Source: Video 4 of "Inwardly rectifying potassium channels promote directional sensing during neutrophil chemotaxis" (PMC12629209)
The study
The authors use living zebrafish larvae, 3 days after fertilization, and neutrophil cell models to ask what membrane potential and inwardly rectifying potassium channels do in neutrophil migration.

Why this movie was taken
It films a neutrophil migrating spontaneously in the head mesenchyme, with no chemoattractant added, in Tg(lyzC:ASAP3; lyzC:mCherry-CAAX). Both markers are expressed in neutrophils. Left panel, ASAP3 (green), a genetically encoded voltage indicator that dims on depolarization. Middle, mCherry-CAAX (red), a membrane label used to correct for local differences in membrane amount. Right, the ASAP3/mCherry-CAAX ratio as a heatmap; a higher ratio means relatively hyperpolarized. No colour key is visible in the first and last frames. Confocal z-stacks projected to 2D; 11 frames, 15 s apart, with a printed clock running from 00:00:00 to 00:02:30 (h:min:s). Scale bar 10 µm.

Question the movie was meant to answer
How is the voltage signal distributed over a neutrophil during spontaneous migration, and does that distribution change as the cell moves and changes shape?

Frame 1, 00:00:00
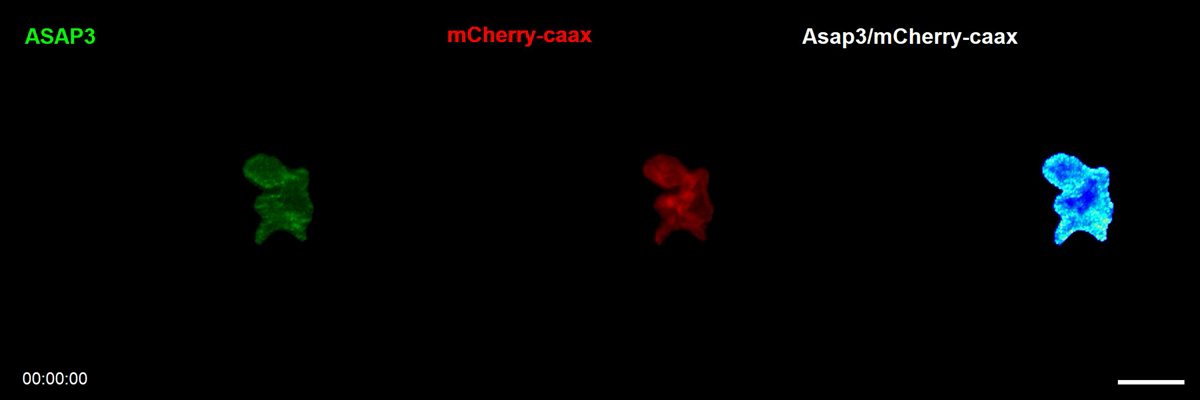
A neutrophil in the larval head mesenchyme is patrolling without any added attractant, so its polarity must come from within or from local tissue cues. In migrating neutrophils generally, Rac- and PI3K-driven actin polymerization pushes out the front while RhoA and myosin contract the rear. Resting potential depends on ion gradients and open channels, and inward-rectifier potassium channels usually hold the membrane negative. The experiment asks whether the voltage signal differs between parts of the cell and shifts with its shape.

At this moment the cell is irregular, about 14 µm long, with a rounded lobe at one end, two pointed projections separated by a concave edge at the other, and a smaller bulge on one flank. One frame cannot say which end leads. The ASAP3/mCherry-CAAX ratio is lowest in the central body and moderately low inside the rounded lobe. It is higher along much of the periphery, with scattered maxima near the two projections, suggesting relatively hyperpolarized membrane there. The central low coincides partly with strong mCherry-CAAX, so internal membranes carrying more mCherry than ASAP3 could also produce it. A cell this small would be expected to equalize voltage quickly, so a pattern that follows protrusion and retraction would be more persuasive than this snapshot.

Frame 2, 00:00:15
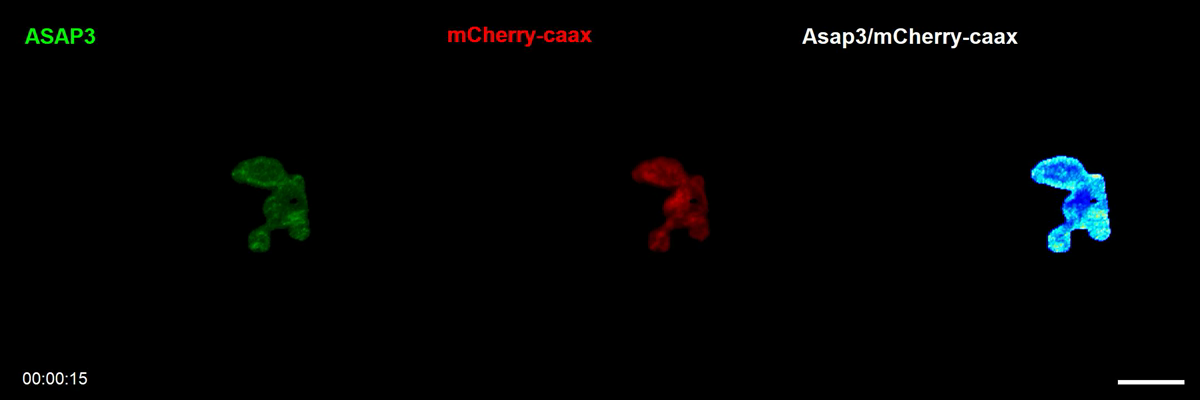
The neutrophil is remodelling several ends at once and has not committed to a single front. The rounded lobe stretches into a tapered arm whose tip advances about 1.7 µm in 15 s, roughly 7 µm/min, a rate consistent with actin-driven protrusion. One pointed projection becomes a rounded knob on a narrow neck and reaches about 1 µm further out, while its partner blunts without advancing. The neck could reflect local cortical contraction pushing cytoplasm into the knob, or squeezing through a tissue gap. A small opening with neither marker appears in the cell body, perhaps where the cell is wrapping around an obstacle.

The ASAP3/mCherry-CAAX ratio stays lowest in the central body, again overlapping strong mCherry-CAAX, and is fairly low inside the advancing lobe. It remains higher at the lobe's rim and in the knob and blunt projection. If the lobe proves to be the front, its interior would be relatively depolarized, but the knob advances with a higher ratio, so protrusion does not yet map onto one voltage state.

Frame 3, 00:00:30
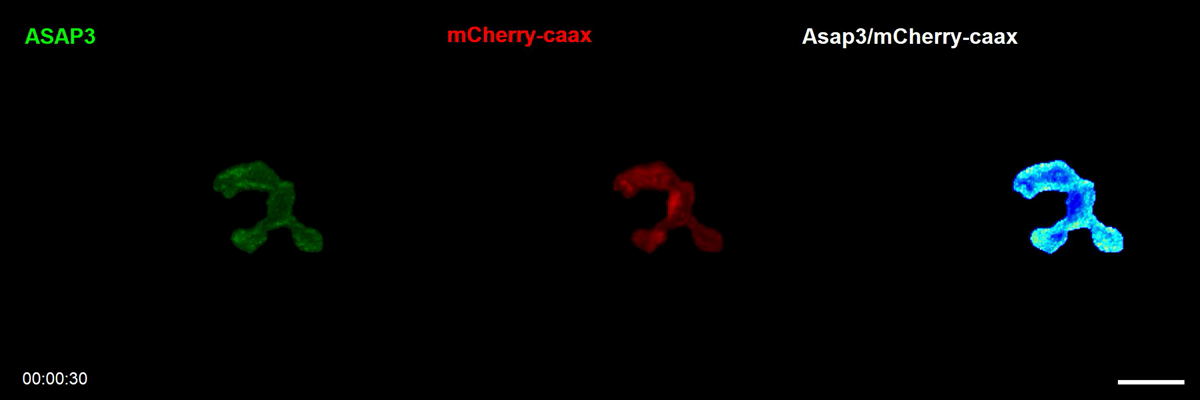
The neutrophil is now feeding three competing protrusions from a shrinking body, so it still has no single front. The arm's tip advances about 2.7 µm in 15 s, near 11 µm/min and faster than before, and hooks back toward the cell. The knob widens and pushes out sideways by a similar distance, and its partner, blunt until now, becomes a second necked knob about 2 µm further out. Meanwhile the body narrows, losing its flank bulge and the opening. The opposite edge now lies about where the opening was, so the strand beyond it probably withdrew. Cortical actomyosin probably squeezes cytoplasm into the arms while actin polymerizes at their tips.

The ASAP3/mCherry-CAAX ratio stays lowest in the body, but small lows now also appear near the arm tip and inside the first knob. The second knob, though extending, stays mostly high. Relative depolarization therefore may accompany some protrusions but not all. Both small lows sit where mCherry-CAAX is about 30–45% above the cell's average while ASAP3 is near or slightly below its own, leaving internal membrane as an alternative in each.

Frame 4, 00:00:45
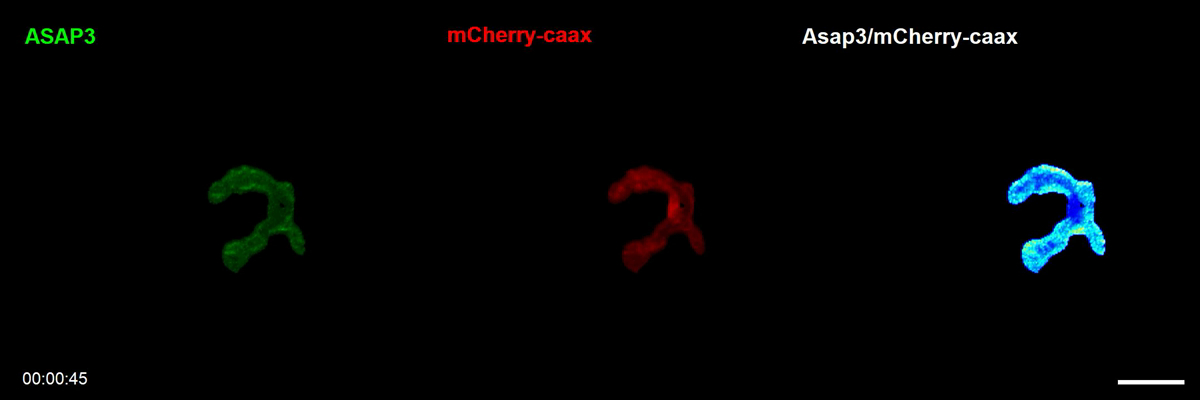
The neutrophil is starting to resolve its competition: the first knob and hooked arm persist while the second knob collapses. The first knob pushes about 3 µm farther in 15 s, near 12 µm/min, and its neck fills into a thick shaft. The arm tip gains only about 1 µm. The second knob shrinks to a thin finger roughly half its former width, as expected if its actin support falls and the cortex contracts. Its cytoplasm has probably moved into the rest of the cell, perhaps helping fill the first knob. A tiny opening also appears in the body, leaving it uncertain whether the earlier one truly closed.

The lowest ASAP3/mCherry-CAAX ratio remains in the body, still over strong mCherry-CAAX. Modest lows run along the arm and the first knob's shaft, but that knob's advancing end stays higher. The withdrawing finger is also fairly high, as it was while extending, so high ratio alone does not distinguish protrusion from retraction here.

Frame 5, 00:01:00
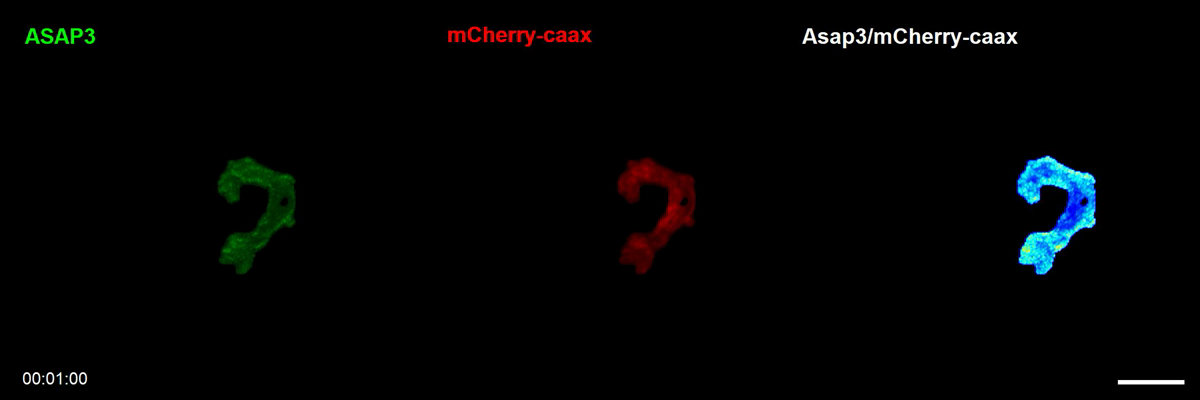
The neutrophil withdraws the finger almost completely and also starts to draw back the hooked arm, so its competition is narrowing toward the knob. The finger's tip retreats about 5 µm in 15 s, near 19 µm/min, leaving only a short corner on the body. That speed fits lost adhesion and actin support with actomyosin recoil. The arm stops extending: its outer edge pulls in about 1.5 µm and its tip swings back by about 3 µm, while the arm thickens near its end. The knob also gains no reach, but it broadens and splits into two small lobes, perhaps because actin now polymerizes at two sites or tissue blocks its path. The body's opening widens to about 1 µm, which favours a persistent gap, possibly around a tissue obstacle.

The low ASAP3/mCherry-CAAX ratio spreads along the body's inner side toward the knob's shaft, still following strong mCherry-CAAX, so internal membrane remains an alternative to depolarization. The splitting knob stays mostly high, with local maxima at its edge, while the arm keeps interior lows. The arm kept such lows while extending as well, so they do not mark withdrawal.

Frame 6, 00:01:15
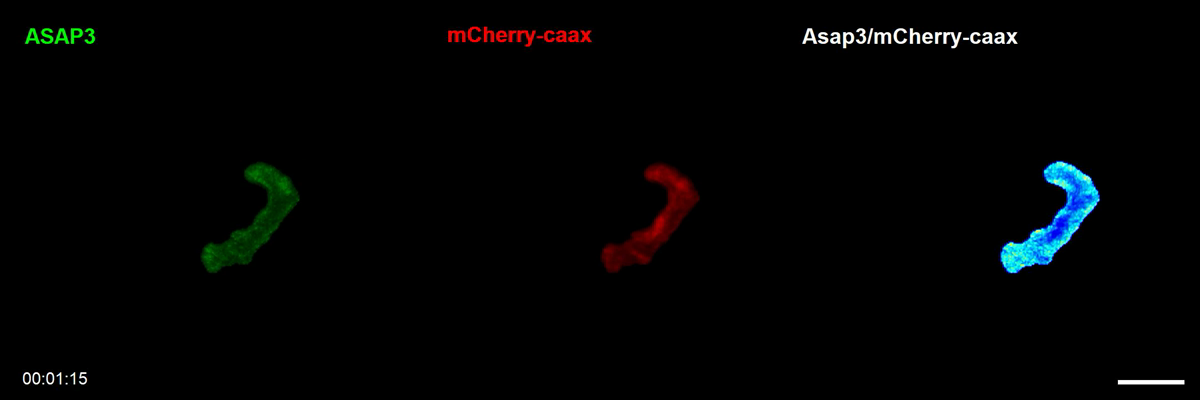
The neutrophil now appears to commit to the knob end and gives up the hooked arm. One of the knob's two lobes pushes about 2.5 µm outward in 15 s, near 10 µm/min, while the other is reduced to a shoulder behind it. The arm tip withdraws roughly 5 µm, losing its hook, and the finger's remnant smooths into a sharper bend in the body. Actin assembly probably now dominates in the surviving lobe, with actomyosin pulling in the arm and supplying membrane and cytoplasm. The body's opening has closed and cell now occupies its place, which weakens my idea of a fixed tissue obstacle.

The advancing end keeps a high ASAP3/mCherry-CAAX ratio, suggesting relative hyperpolarization, while the strongest low extends into the shaft behind it and a weaker one lies at the bend. Strong mCherry-CAAX still overlaps the shaft low. The retracting arm also keeps a fairly high rim, so the front-to-body contrast is clearer than any front-to-rear one.

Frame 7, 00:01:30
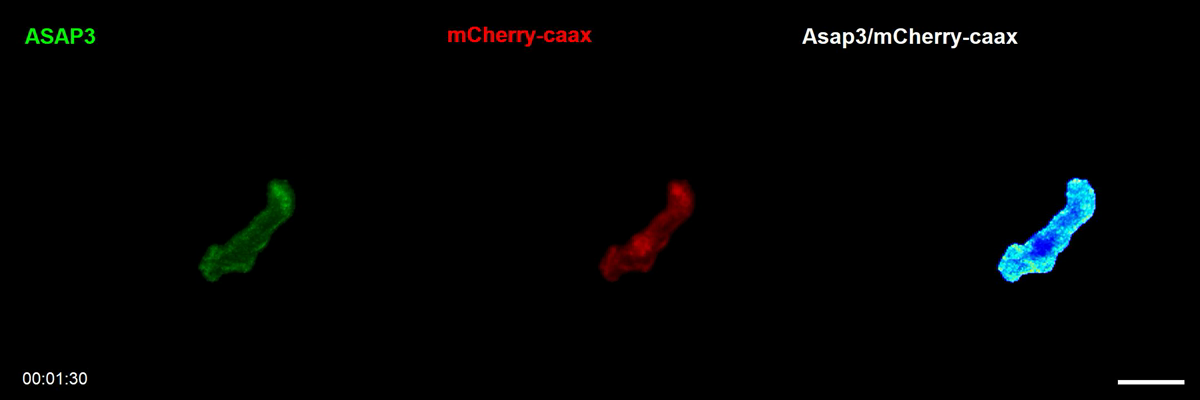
The neutrophil consolidates into a single axis, with the former arm now acting as its rear. The arm's end withdraws between 4 and 5 µm in 15 s, near 18 µm/min, straightening the bend, while the front gains only about 1.5 µm and its flank shoulder widens. Myosin-driven contraction at the rear probably outpaces actin-driven extension, pushing cytoplasm forward to broaden the front. This supports the earlier reading that the cell had committed to the knob end.

The strongest low in the ASAP3/mCherry-CAAX ratio travels about 3.5 µm forward, condenses just behind the front, and moves together with the mCherry-CAAX bright patch. That joint movement strengthens the idea of an internal membrane compartment carried with the cell body, although local depolarization remains possible. In the shortening rear, both markers brighten, as membrane bunching or a thicker tail would produce, and the ratio stays intermediate to high, so strong mCherry-CAAX alone does not make a low. The outermost front also stays mostly high, with a slight interior low. Because the low has crossed into the leading half, that half now averages about a tenth below the trailing half, the reverse of the previous frame.

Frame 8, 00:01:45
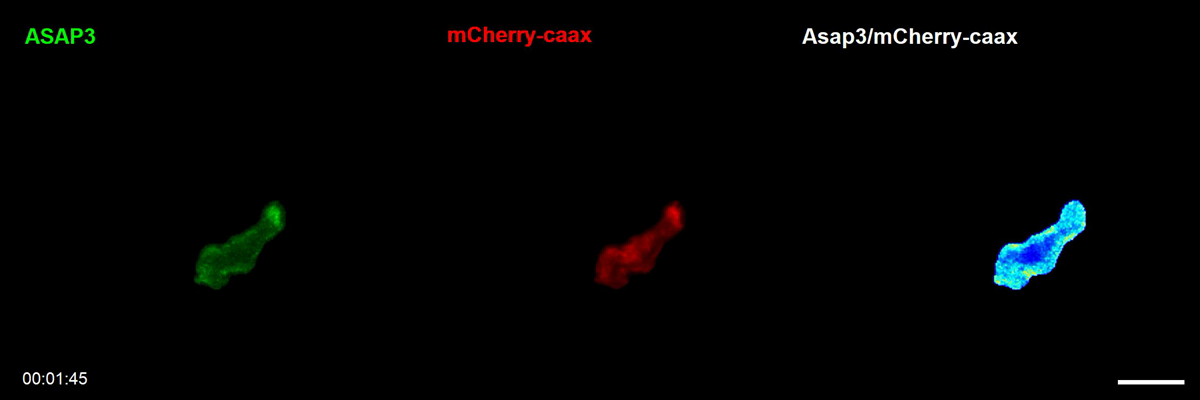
The neutrophil keeps moving along its single axis by drawing in its rear faster than it extends its front. The rear tip withdraws about 3.3 µm in 15 s, near 13 µm/min, and becomes a rounded, uropod-like knob on a narrower neck, while the front gains only about 1 µm. The front instead fills out sideways into a broad, blunt end, so the cell shortens by about 2 µm. Myosin contraction at the rear probably drives cytoplasm forward, with actin assembly spread over a wider edge. Both markers brighten further in the rear knob, consistent with membrane gathering there or with a thicker tail.

The low ASAP3/mCherry-CAAX ratio moves about 2 µm forward and broadens, reaching into one side of the front and back toward the neck. mCherry-CAAX is also broadly strong through this body, so internal membrane remains an alternative to depolarization. High-ratio patches lie at the front corner, but also along the flanks and both sides of the neck. The rear knob resembles the outermost front, so periphery against interior is plain, but with the low inside it the leading half still averages about a tenth below the trailing half.

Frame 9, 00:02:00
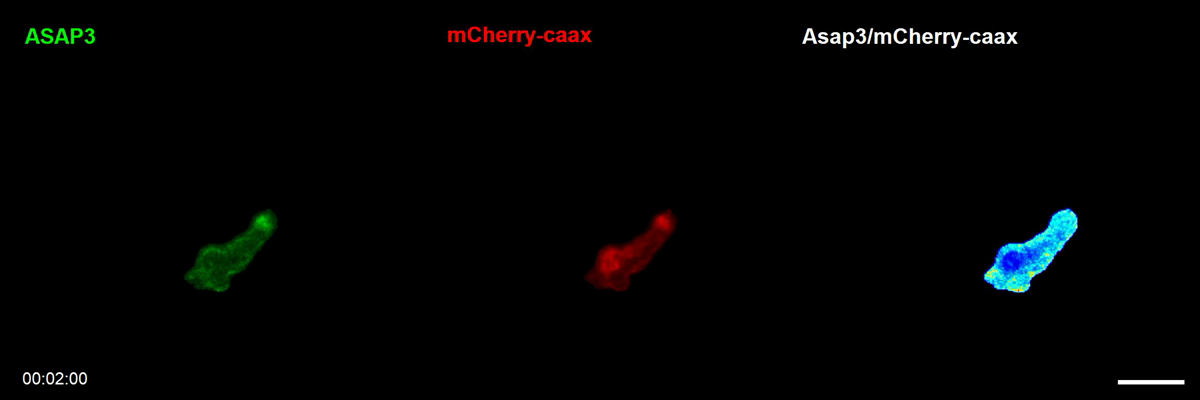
The neutrophil now translocates with nearly constant length, its rear and front moving at closer rates. The rear tip advances about 1.8 µm in 15 s, near 7 µm/min and roughly half its previous speed, while the front's leading corner gains about 1.4 µm. The neck widens, so the tail becomes a smoother column, probably as rear contraction eases or cytoplasm redistributes. The blunt front reshapes into a pointed corner and a rounded lobe, probably by actin-driven protrusion.

The lowest ASAP3/mCherry-CAAX ratio moves about 3 µm forward and condenses into a round spot roughly 3 µm wide, precisely where mCherry-CAAX forms a compact bright patch. That shape and joint movement favour an internal membrane compartment over local depolarization. The highest ratios gather at both front lobes, where mCherry-CAAX is well below the cell's average but ASAP3 only slightly so; a relatively hyperpolarized edge is possible, as is less internal membrane in thin protrusions. These maxima do not make the whole front high. With the low now so far forward, the leading half averages about a quarter below the trailing half. Away from bright and dim mCherry-CAAX extremes the halves match, so the gradient comes largely from the patch.

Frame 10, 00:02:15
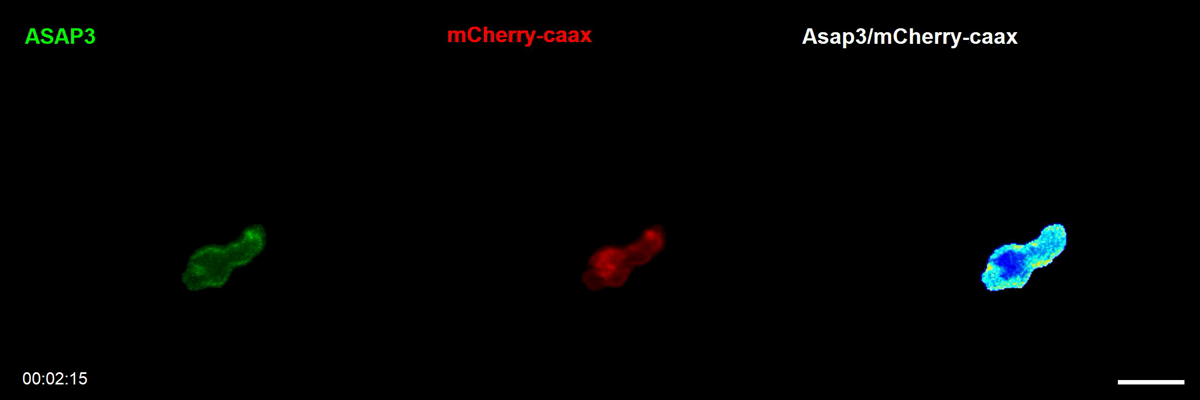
The neutrophil drives its rear forward again while its front nearly stalls, so it shortens by about 2 µm. The rear tip moves about 2.7 µm in 15 s, near 11 µm/min, whereas the leading corner gains only about 0.5 µm. Rear myosin contraction probably pushes cytoplasm into the body, which rounds up and fills the recess behind the corner, while the separate front lobe merges into a broad edge. A waist forms between the body and the stubby tail, perhaps from local cortical contraction or a tight tissue gap. The cell's outline also loses about 13% of its area and both markers lose about 16% of their summed signal, so part of the cell may be turning out of the imaged depth.

The lowest ASAP3/mCherry-CAAX ratio stops advancing and spreads to about 4 µm across, as the bright mCherry-CAAX patch also broadens. This again fits internal membrane, now rearranged as the body rounds. The front's strongest maxima fade, while high patches appear along the waist and tail flank. The outermost front and the tail have similar ratios, but the leading half as a whole averages about a third below the trailing half. The difference is smaller, about a tenth, where mCherry-CAAX is moderate, so local depolarization toward the front becomes possible.

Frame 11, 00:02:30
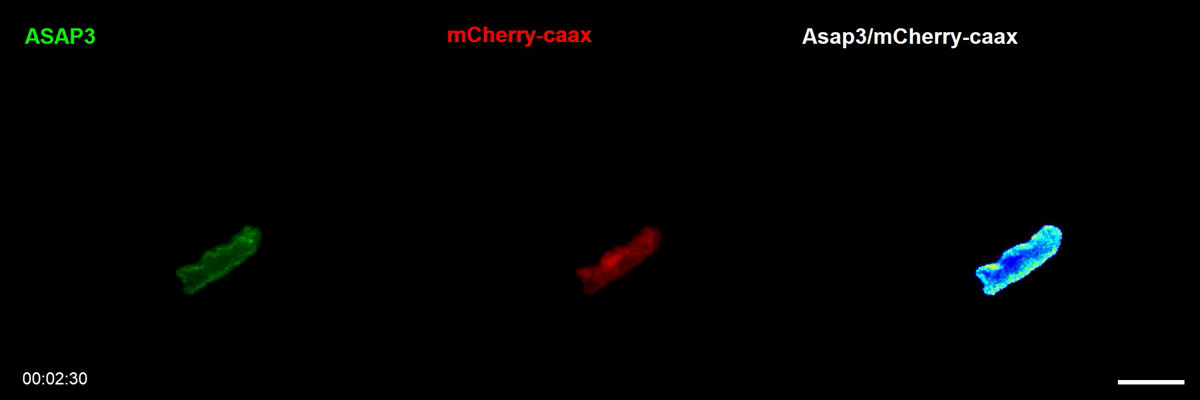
The neutrophil reshapes its broad front into two small lobes, while its rear slows. Each lobe advances roughly 1 µm in 15 s, near 4 µm/min, but the membrane between them barely moves. Actin probably now polymerizes at two sites, or tissue blocks the middle, as when the knob split earlier. The rear also gains only about 1 µm. The body slims and the waist fills out, making the cell a more even column, and its outline loses another 13% of area, as cytoplasm redistributes or part of the cell leaves the imaged depth. The tail's bright accumulation of both markers fades.

The lowest ASAP3/mCherry-CAAX ratio stays over the compact mCherry-CAAX patch, and weaker lows extend back toward the tail and into one front lobe. mCherry-CAAX in that lobe's interior is above the cell's average, so internal membrane could explain this low too. Behind it the low continues where mCherry-CAAX is near average but ASAP3 is dim, a better candidate for local depolarization. High patches remain along both flanks, the lobes' edges and the rear rim. Across the movie, periphery stays above interior. Since the cell settled on one axis, the leading half has also stayed below the trailing half, here by about a quarter.

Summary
A neutrophil in the larval head mesenchyme moved by letting several protrusions compete, then keeping one. In neutrophils generally, Rac- and PI3K-driven actin extends the front and myosin contracts the rear; neither is labelled here. From 00:00:00 to 00:00:45 the irregular cell extended up to three arms from a narrowing body, with tips advancing at about 7–12 µm/min. It withdrew one finger by 00:01:00, at about 19 µm/min, as the hooked arm also began to pull back. By 00:01:15 the opposite knob had become the front. From 00:01:30 to 00:02:30 the cell travelled along one axis, its rear usually moving faster than its front, and ended as a compact column with two small front lobes. Its outline fell from about 103 to 57 µm² after 00:01:00. Throughout, the ASAP3/mCherry-CAAX ratio was lowest in the cell body, over strong mCherry-CAAX and rather dim ASAP3, and higher along the periphery. The low moved into the leading half at 00:01:30 and stayed there.

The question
The ratio is uneven and redistributes as the neutrophil polarizes. While arms compete, the low is central and extending and withdrawing arms share no distinct signature. At 00:01:15 the leading end is highest. From 00:01:30 onward the leading half averages below the trailing half, by about a tenth at first and a quarter to a third from 00:02:00, suggesting a relatively depolarized front half and hyperpolarized rear. The outermost front edge nevertheless stays high until 00:02:15. In the study's movie of a neutrophil migrating toward LTB4, the front is also lower than the rear for most of its directed travel, so the direction agrees. Voltage is not isolated, however. The low follows bright mCherry-CAAX, and at moderate mCherry-CAAX the front half is lower only at 00:02:15 and 00:02:30. The LTB4 cell also has a high rim and low interior, so that contrast may partly reflect marker distribution. Voltage indicator trapped inside cells does not report plasma-membrane voltage, and differently placed fluorophores can distort such ratios (PMC8901740). One cell, projection and the lack of a calibrated key add to these limits.

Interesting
1. A compact mCherry-CAAX patch, where ASAP3 is about 20% below the cell's average, moves forward with the cell body (clear at 00:02:00 and 00:02:30). It could be Golgi or endosomal membrane. I am confident of the co-movement and moderately confident of an internal compartment; the tail, bright for both markers, lacks such a low. Test with organelle markers and a voltage-insensitive ASAP3 mutant.

2. The neutrophil withdrew the finger and then the arm as the knob end took over (00:00:45–00:01:15). In neutrophils, membrane tension inhibits protrusion at a distance (PMC4900667), and neutrophil-like cells with a split front resolve it late, once stretching weakens each front (PMC10150694). The sequence here is clear; the cause is a guess. Test with Rac or PI3K reporters, tension probes, and local optogenetic Rac activation in one arm.

3. The rear often outpaced the front, and both markers brightened in the tail, peaking around 00:01:45–00:02:00 and fading by 00:02:30. Contraction may drive this translocation and bunch membrane for a while. I am moderately confident in rear-driven movement and less so in bunching, since tail thickness could brighten both, and total signal of both markers fell about 40% after 00:01:00, perhaps as part of the cell left the imaged depth. Test with a myosin reporter, myosin inhibition, and deeper 3D volume and endocytosis imaging.

